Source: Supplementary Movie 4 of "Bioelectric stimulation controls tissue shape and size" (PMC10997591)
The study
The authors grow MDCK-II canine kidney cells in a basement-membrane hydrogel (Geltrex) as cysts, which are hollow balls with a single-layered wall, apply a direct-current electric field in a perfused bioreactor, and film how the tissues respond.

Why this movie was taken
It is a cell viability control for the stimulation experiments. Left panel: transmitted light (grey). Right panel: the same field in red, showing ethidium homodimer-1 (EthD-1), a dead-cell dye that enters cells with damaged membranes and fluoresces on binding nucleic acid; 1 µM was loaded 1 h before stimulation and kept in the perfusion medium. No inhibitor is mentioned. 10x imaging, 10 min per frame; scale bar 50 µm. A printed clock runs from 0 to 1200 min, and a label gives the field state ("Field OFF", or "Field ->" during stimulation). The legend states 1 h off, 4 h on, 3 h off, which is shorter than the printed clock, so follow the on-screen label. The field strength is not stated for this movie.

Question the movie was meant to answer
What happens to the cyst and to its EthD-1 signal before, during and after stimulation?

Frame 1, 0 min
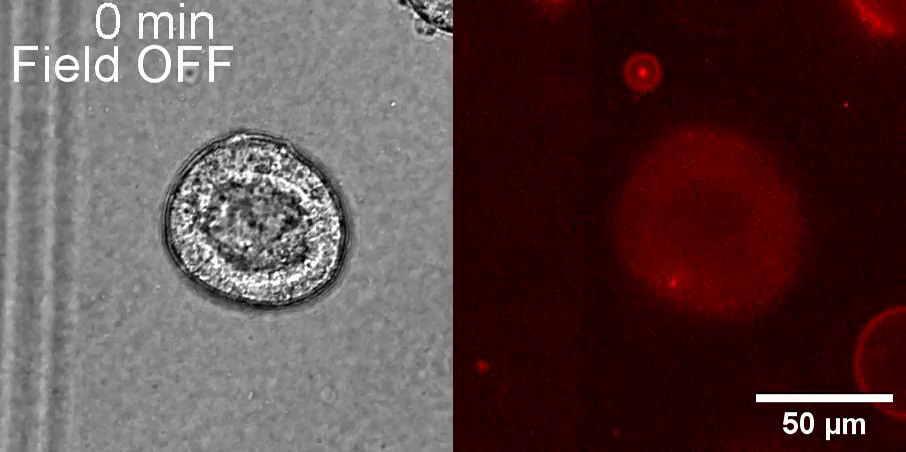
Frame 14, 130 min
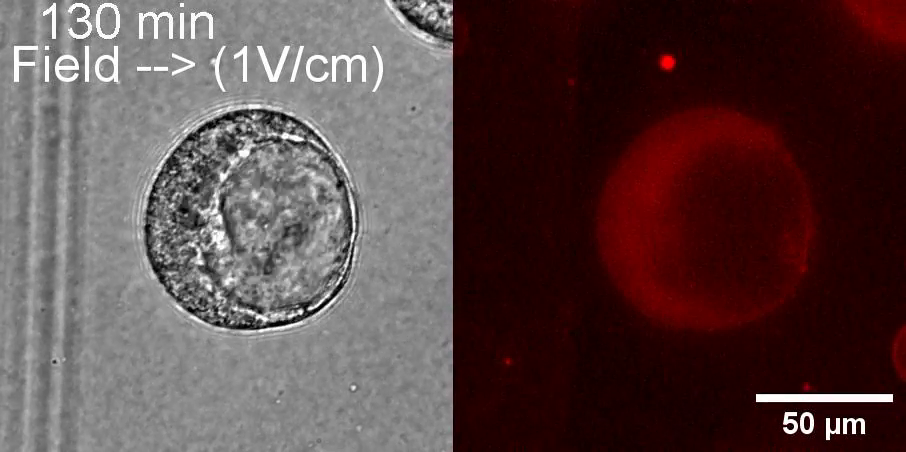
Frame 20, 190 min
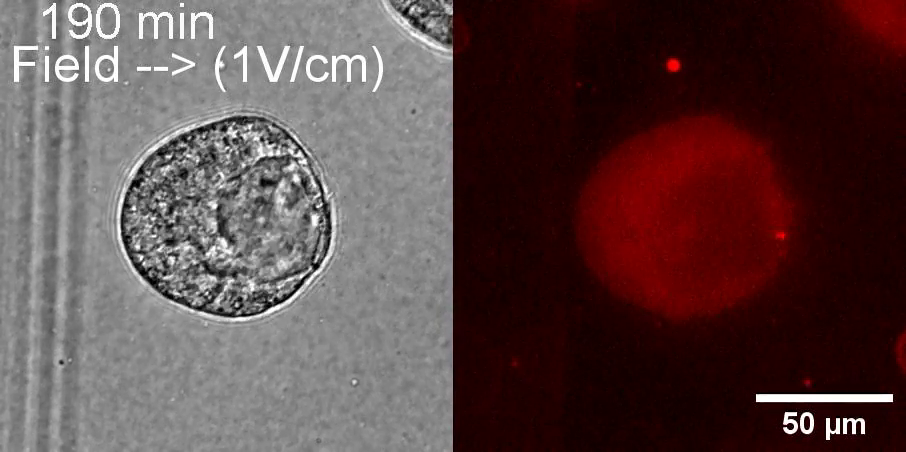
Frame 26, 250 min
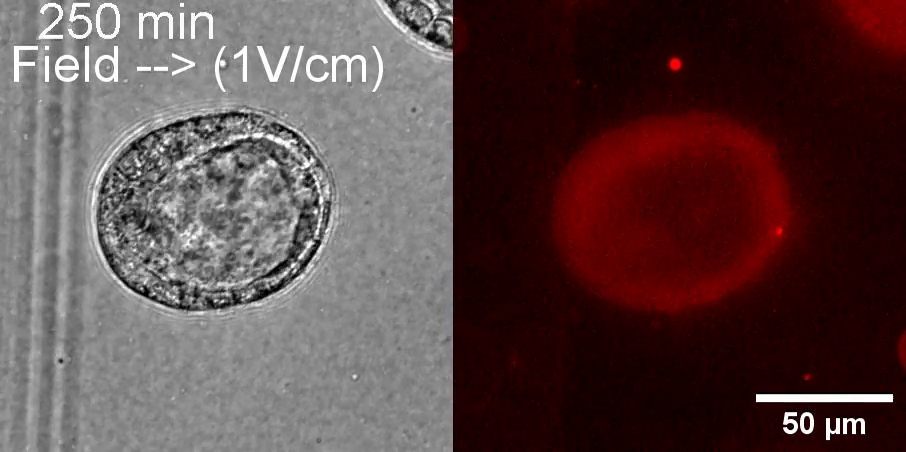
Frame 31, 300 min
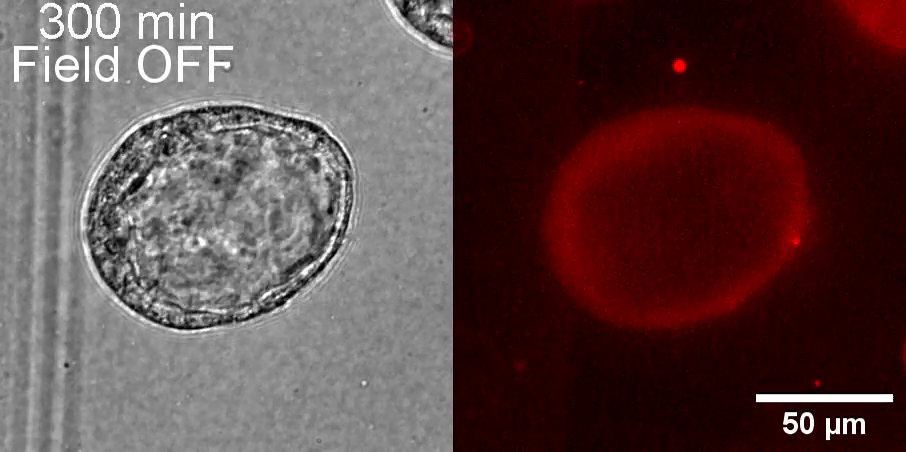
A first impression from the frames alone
Epithelium thickens and travels toward the tail of the field arrow, opposite to the crowding reported in the companion tracking movie. Seen: by 130 min the tail-side wall is far thicker than the arrow-side wall, and the cyst body moves tailward while debris in the gel does not. Earlier notes state that cells in the paper's nuclear-tracking movie crowd at the arrow's head. Inference: the arrow convention may differ between movies, crowding direction may depend on cyst state, or the thick side may arise from the lumen being displaced toward the arrow rather than from cells migrating toward the tail. Those mechanisms predict different cell tracks.

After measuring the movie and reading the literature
Cyst thickens opposite to its printed field arrow
In both viability-control movies (2 of 2 central cysts) the kidney cyst thickens and shifts toward the tail of the printed field arrow, whereas in the 4 other MDCK movies I opened the thick side is at the arrow's head; a mirrored view, swapped leads or a wrong arrow is likelier than reversed cell behaviour, but the electrode polarity could not be checked.

The deciding test could not be run: nothing available states the electrode polarity or image orientation of this movie. What follows separates what is seen from what is inferred.

An MDCK cyst in a direct-current field becomes lopsided. The paper shows cells crawling around the hollow ball toward the cathode, a tall wall forming there and a thin one behind, with nuclear tracks, polarity reversal and PI3K inhibition as support. The first reader noticed that here the tall wall forms at the tail of the printed arrow.

That is seen. Both walls start at about 15 µm; at 130 min the tail-side wall is about 28 µm and the head-side wall about 3, at 150 min about 35 and 3 (eye readings). The EthD-1 ratio rises from 1.0 to 1.5 but is back at 1.0 by 200 min, and in Movie 5 it does not track the thickening, so it is weak support. The whole cyst also shifts tailward, about 29 µm by 300 min against a gel that drifts the other way, and is at -9 µm by 1200 min. The lopsidedness declines from about 220 min with the field still labelled on. Whether the shift is migration, elastic displacement or tilt is untested.

Movie 5, the sister movie, also thickens and shifts left, and its out-of-focus neighbour shifts about 19 µm left, though both made a small headward move first. So 2 of 2 EthD-1 cysts oppose their arrow. In Movies 3, 7, 8 and 10, 4 of 4 follow it, and Movie 7 switches with it. In Supplementary Fig. 14, 15 of 17 are thicker on the right, 2 unclear, none clearly left. Movie 3 shows that 10x transmitted imaging is not the reason.

The inferred explanation, about 80%, is an orientation mismatch in the two EthD-1 movies: mirrored view, swapped leads or a generic arrow. Their '1V/cm' is doubtful too, lying below the 5-9.5 V/cm of the Methods although the cyst inflates 1.8-fold. Against it, no document shows a flip, and two cysts that may share one experiment are not independent.

A genuine anode-directed response keeps about 10%. The direction is invertible by a PI3K inhibitor, but none is mentioned, and other kidney cells go to the cathode at 2 V/cm.

The observation is real. Of the first reader's readings, a differing arrow convention is best supported. The thickening is already in the paper; the reversed sign is most likely a labelling artefact, worth asking the authors about.

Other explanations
1. Genuine anode-directed response of untreated MDCK cysts in this condition (1 V/cm if true, or EthD-1 present), about 10%. For: 2 of 2 cysts agree with it as labelled; the paper shows MDCK direction is invertible by PI3K inhibition and opposite in hiPSC spheroids. Against: no inhibitor mentioned; 1.8-fold inflation and rupture are hard to reconcile with 1 V/cm; HK-2 and HEK-293 cells go to the cathode at 2 V/cm (another cell type in 2D).

2. Unreported PI3K inhibitor or mislabelled sample, about 3%. For: resembles Fig. 5d. Against: nothing states it.

3. Direction varying at random between cysts, about 3%. For: only two central cysts. Against: 2 of 2 tailward here, 4 of 4 headward in the other movies, 15 of 17 to the right in Supp. Fig. 14 with none clearly left.

4. Lumen pushed headward, or a tilt in z, without cells moving tailward, about 4%. For: widefield, no nuclei. Against: both edges move tailward against gel drift; in Movie 10 tracked nuclei move to the thick side. It would not explain the arrow conflict.

5. Stage or gel drift: excluded for the shift, as drift is opposite.

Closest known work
PMC10997591 (source, opened in part): nearest. Same reversible one-sided thickening, attributed to electrotaxis; its PI3K-inhibited cysts thicken on the anode side as Movies 4/5 would if their arrows were right, but those were drug-treated. What is left as new: only the sign in two movies, most likely a label matter, and a partly recoverable shift of the whole cyst.
PMC8476913 (opened by search terms): HK-2 and HEK-293 kidney cells in 2D go to the cathode at 200 mV/mm; not MDCK, not cysts.
PMC10925272, PMC11186957 (abstract openings only): electrotaxis of epithelial monolayers.
Six searches returned no untreated MDCK cyst thickening toward the anode.

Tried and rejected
Drift as the cause of the shift: opposite sign. Stripe registration: ambiguous because the stripes are periodic, not used. EthD-1 left/right ratio as main measure: fails in Movie 5 and fades early in the main movie. Movie 5 outlines at 100-130 min: merge with a neighbour. 10x transmitted light as the reason: rejected by Movie 3. Neighbours as independent thickness tests: out of focus or cut by the frame, only their position could be used. Movie 7 after field-off: the ratio is still 2.29 at 180 min, so loss of asymmetry is incomplete within 1 h there. Peer-review file: unreadable beyond its opening.

